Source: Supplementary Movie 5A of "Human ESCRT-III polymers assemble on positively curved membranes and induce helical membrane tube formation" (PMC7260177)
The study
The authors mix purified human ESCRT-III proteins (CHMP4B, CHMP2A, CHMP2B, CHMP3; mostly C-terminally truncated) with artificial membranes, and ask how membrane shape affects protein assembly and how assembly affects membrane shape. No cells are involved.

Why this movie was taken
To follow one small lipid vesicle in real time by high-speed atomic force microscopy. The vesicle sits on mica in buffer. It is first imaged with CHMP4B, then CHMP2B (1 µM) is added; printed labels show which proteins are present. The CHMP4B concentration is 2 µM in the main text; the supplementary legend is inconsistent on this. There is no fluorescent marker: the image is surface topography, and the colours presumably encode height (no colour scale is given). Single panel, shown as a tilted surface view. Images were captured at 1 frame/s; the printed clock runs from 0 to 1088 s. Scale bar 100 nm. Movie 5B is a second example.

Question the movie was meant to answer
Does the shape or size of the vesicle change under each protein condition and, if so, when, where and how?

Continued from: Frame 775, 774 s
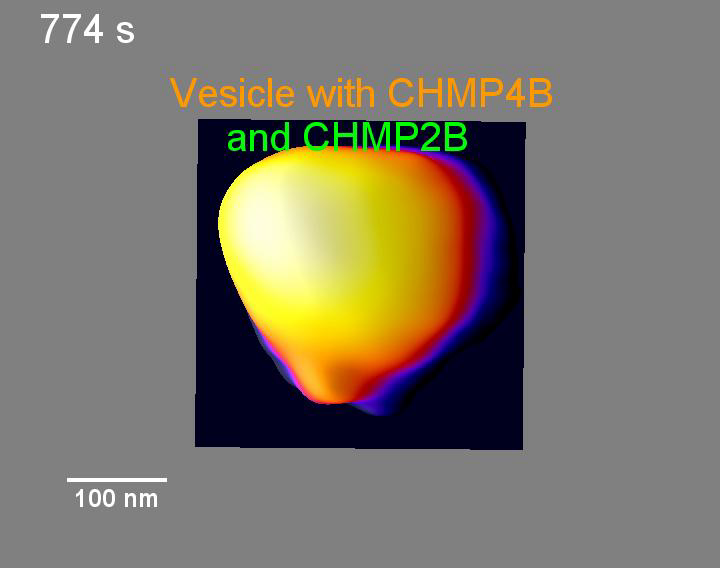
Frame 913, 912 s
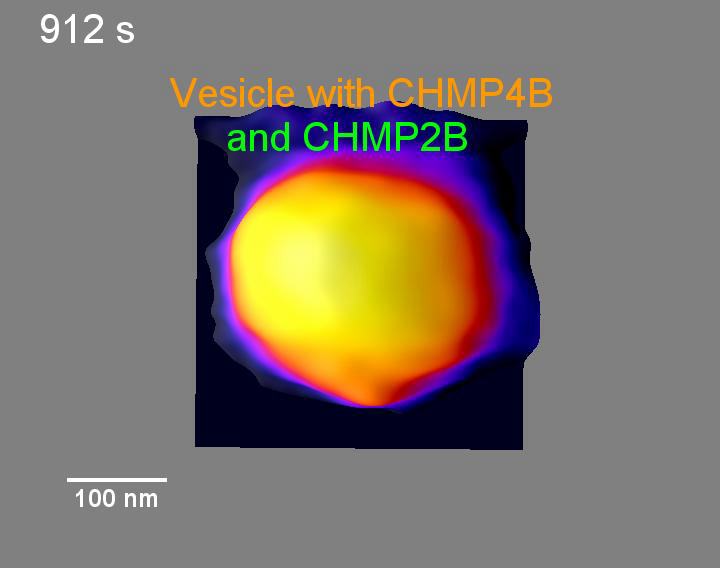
The vesicle's outgrowth persists but becomes less distinct: with CHMP4B and CHMP2B present, the near-end nub keeps its blunt form and stands about 34 nm proud at 796 s, about 20 nm at 820–870 s, and survives as a short point of 12–14 nm by 888–912 s. It never disappears for long and stays at the same end, so a fixed local deformation remains likely. Its loss of relief could be partial retraction of the bud, but it coincides with notched flanks and a ragged low skirt or deposit around the near foot, so poorer tip tracking or loose material caught there could blur it. A steadily growing polymer tube is not supported over this interval.

The dome stays closed and its body holds about 205 nm across at matched crest height, without collapse. Its crest drops at 844 s, is high again by 854–882 s, then reads lower at 888 and 912 s, within the usual swings. By 912 s the skirt has moved to the far side, which fits unstable tip tracking better than spreading membrane. Softening or early leakage would require the lower crest to persist.

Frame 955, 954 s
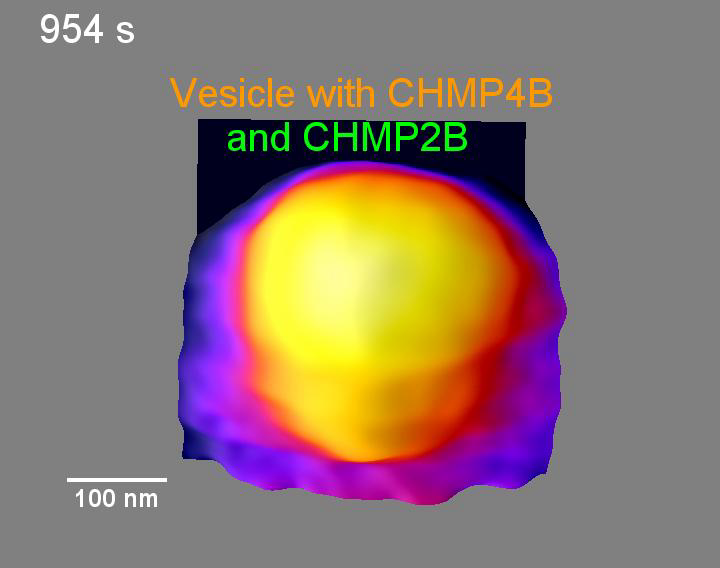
The vesicle's outgrowth enlarges beyond anything seen earlier, about twelve minutes after CHMP2B was added. The near end lengthens from 920 s, and between 930 and 932 s the dome narrows through concave shoulders into a nub about 60 nm long. It stands some 40–60 nm proud of the rounded body through 952 s, against about 35 nm at its clearest before, and reads higher than before, with a lower lobe beside it from 926 s. The body stays about 205 nm across and its crest is high, arguing against early leakage. Growth at the same site in a second step is most simply explained by a bud that CHMP4B and CHMP2B are extending or stabilising, but no coat is resolved, and pinning to mica or a changed tip could also contribute.

The nub is clearest when the dome is high and the skirt small, so poor tracking may have hidden part of it earlier.

At 954 s a broad, raised skirt surrounds the vesicle and the nub becomes a wide step. Appearing within 2 s, this more likely reflects lost tracking than membrane spreading, unless it persists.

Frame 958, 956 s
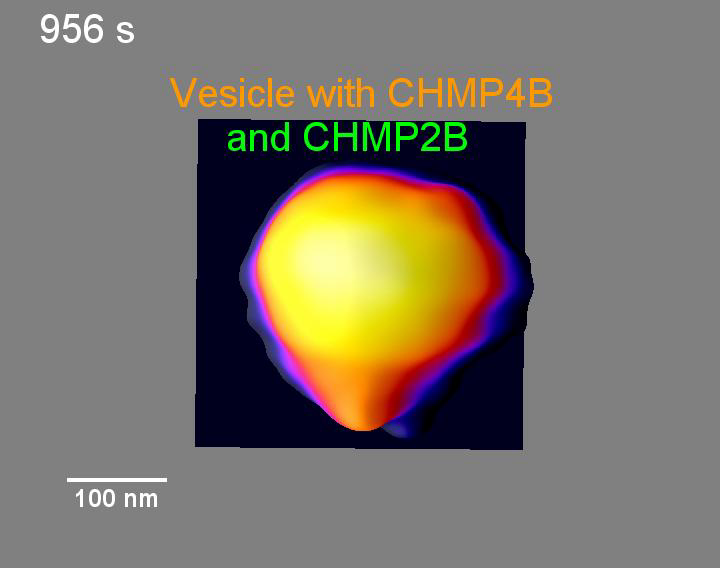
[clock 956 s] The vesicle's near-end outgrowth survives the disturbance at 954 s, while the broad raised skirt is gone within 2 s. Membrane that had spread on mica could hardly retract so fast and leave the same shape behind, so the skirt was almost certainly lost tip tracking, as suspected. With it gone, the closed dome is again about 250 nm across with a high crest, so the vesicle has not ruptured or obviously leaked.

The dome now tapers into a blunt nub roughly 70 nm long, with the small, low lobe still beside it. Its shoulders are straighter than the concave ones seen up to 948 s, making it more a cone than a necked bud, and its length is within the earlier range, so growth cannot be claimed. Its return at the same end supports a lasting local deformation, which CHMP4B and CHMP2B may be stabilising. No coat is resolved, and pinning to mica or an altered tip shape would also recur in the same place.

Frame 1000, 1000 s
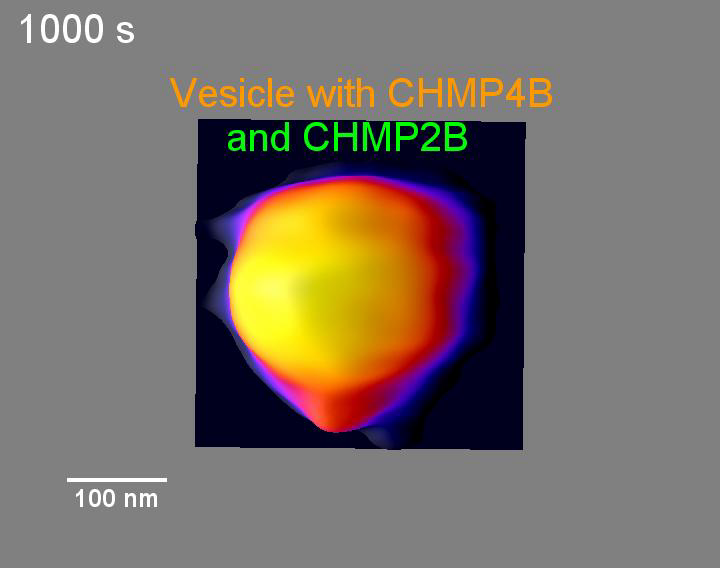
The vesicle keeps its outgrowth at the same end for another 44 s with CHMP4B and CHMP2B present, but the nub does not lengthen or pinch off. It shortens to a point at 964 s, is blunt at 972–978 s, merges into a cone at 984 s and has concave shoulders again at 992 s. Growing polymer should drive extension or a tighter neck, so over this interval a held deformation is likelier than active tubulation. The nub is distinct at 972 and 992 s despite a broad skirt, so a skirt does not always hide it.

The whole vesicle jumps sideways by about 50 nm at 984 s and moves back by nearly 90 nm in stages by 1000 s, probably through scan offsets or sliding on mica. The nub travels with it, so it belongs to the vesicle and is not made by the scan edge. The closed dome's crest is highest at 984 s. By 1000 s the dome and nub both read lower, with the body narrowed. Leakage or constriction could do this, but a joint drop within 8 s, alongside new flank flares, better fits tip indentation or poor tracking. Failure to recover would favour real volume loss.

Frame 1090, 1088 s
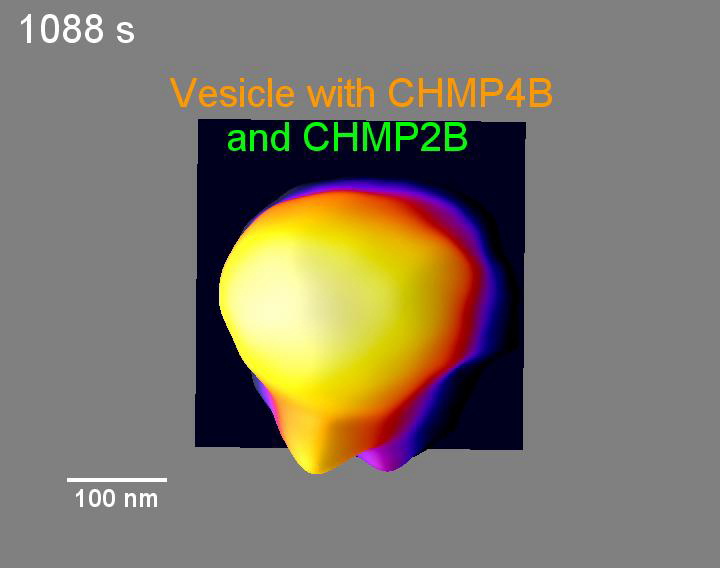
The vesicle regains its height and breadth by 1002 s, so the drop at 1000 s was not lasting leakage or constriction. With CHMP4B and CHMP2B present, it ends as a closed, high dome whose body is about 210 nm across at matched crest height. A broad skirt at 1060 s is gone by 1066 s, again more like lost tip tracking than membrane spreading.

The outgrowth stays at the same end throughout, as a cone at 1014 and 1044 s and a nub with concave shoulders at 1074 and 1088 s. It stands roughly 35–50 nm proud and probably reaches the scan edge, so further lengthening cannot be judged, but it reads taller in the last half-minute than in any earlier interval. The lobe beside it is also higher in several scans from 1084 to 1090 s, suggesting a second outgrowth on the same flank.

Overall, CHMP4B alone gave no lasting deformation. After CHMP2B, a trace at the near end by about five minutes grew into a taper at six to seven, a nub by about ten and a larger nub from about twelve, without scission or collapse. The two proteins may stabilise it, but no coat is resolved, and mica pinning, a changed tip or delayed CHMP4B action remain possible.

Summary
The system is a closed lipid vesicle on mica with only its outer leaflet exposed to protein. CHMP4B can polymerise on membrane, and CHMP2B is thought to modify such polymers, but neither protein is resolved here, so binding is inferred. No Vps4 or ATP is mentioned, so reshaping would have to come from assembly, tension or adhesion.

With CHMP4B alone (0–186 s), the vesicle stayed a broad, rounded mound without a lasting bud, neck or tube. Its height swung within seconds, probably through tip indentation or poor tracking. CHMP2B was labelled from 188 s, and the field was blank to 306 s.

At 308 s the vesicle still looked low and ragged, as at 186 s; by 342 s it was a smooth, high dome. Its main body then narrowed and stayed narrower. One end, rounded until about 440 s, carried a low step at 476–510 s, which rose into a taper (550–640 s) and a nub (764–800 s), lost relief by 870–912 s, then enlarged abruptly at 926–932 s and persisted to 1088 s. There was no scission or collapse. Sudden whole-body shifts were probably scan offsets.

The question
The movie answers largely for shape and partly for size. With CHMP4B alone, neither changed lastingly. With CHMP2B added, the vesicle grew a local outgrowth at one end: a trace about five minutes after addition, a taper at six to seven, a nub by about ten and a larger one from about twelve. It stood 0 nm proud of the rounded body before 450 s, about 15 nm at 600–640 s, 32 nm at 765–800 s and 35–50 nm from 931 s. Growth was stepwise, with a partial loss near 900 s. At equal crest height the main body also narrowed, from about 250 nm (12–186 s) and 240 nm (333–371 s) to about 205 nm by 511–640 s; perspective, clipping and changed tracking could account for part of this. A second vesicle with both proteins (Movie 5B) likewise develops a nub at one end over minutes, and then a lower lobe beside it, which makes chance unlikely. The cause is still not proved: each is one vesicle and neither movie has a buffer-addition control. Mica pinning, tip change or delayed CHMP4B action could contribute.

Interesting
1. The outgrowth builds up at one site and travels with the vesicle through several jumps. A local protein patch could hold and extend a bud, or the membrane could be pinned to mica. I am fairly confident the deformation is real, less so of its cause. Fluorescent CHMP2B with AFM, rotated scans and buffer-only additions would test this.

2. The dome becomes narrower, and at 446–570 s its crest is higher and steadier than with CHMP4B alone. CHMP2B makes small vesicles about three times stiffer [PMC8033747], so a coat could be resisting the tip, and membrane may pass from body to nub. Confidence is low, because the larger swings return later and imaging force may have changed. Force–indentation curves on the same vesicle before and after CHMP2B would test it.

3. The outgrowth appears minutes after addition, and a fainter foot beside it, present from about 480 s, becomes a clear lobe by 1084–1090 s. Slow rearrangement of CHMP4B polymer by CHMP2B could explain the delay: in Movie 4, a flat CHMP4B spiral in CHMP2B loses its regularity over a similar five to ten minutes. The lobe could be a second assembly site. Confidence is low to moderate. Varying CHMP2B concentration, omitting CHMP4B and imaging fixed vesicles by cryo-electron tomography would help.

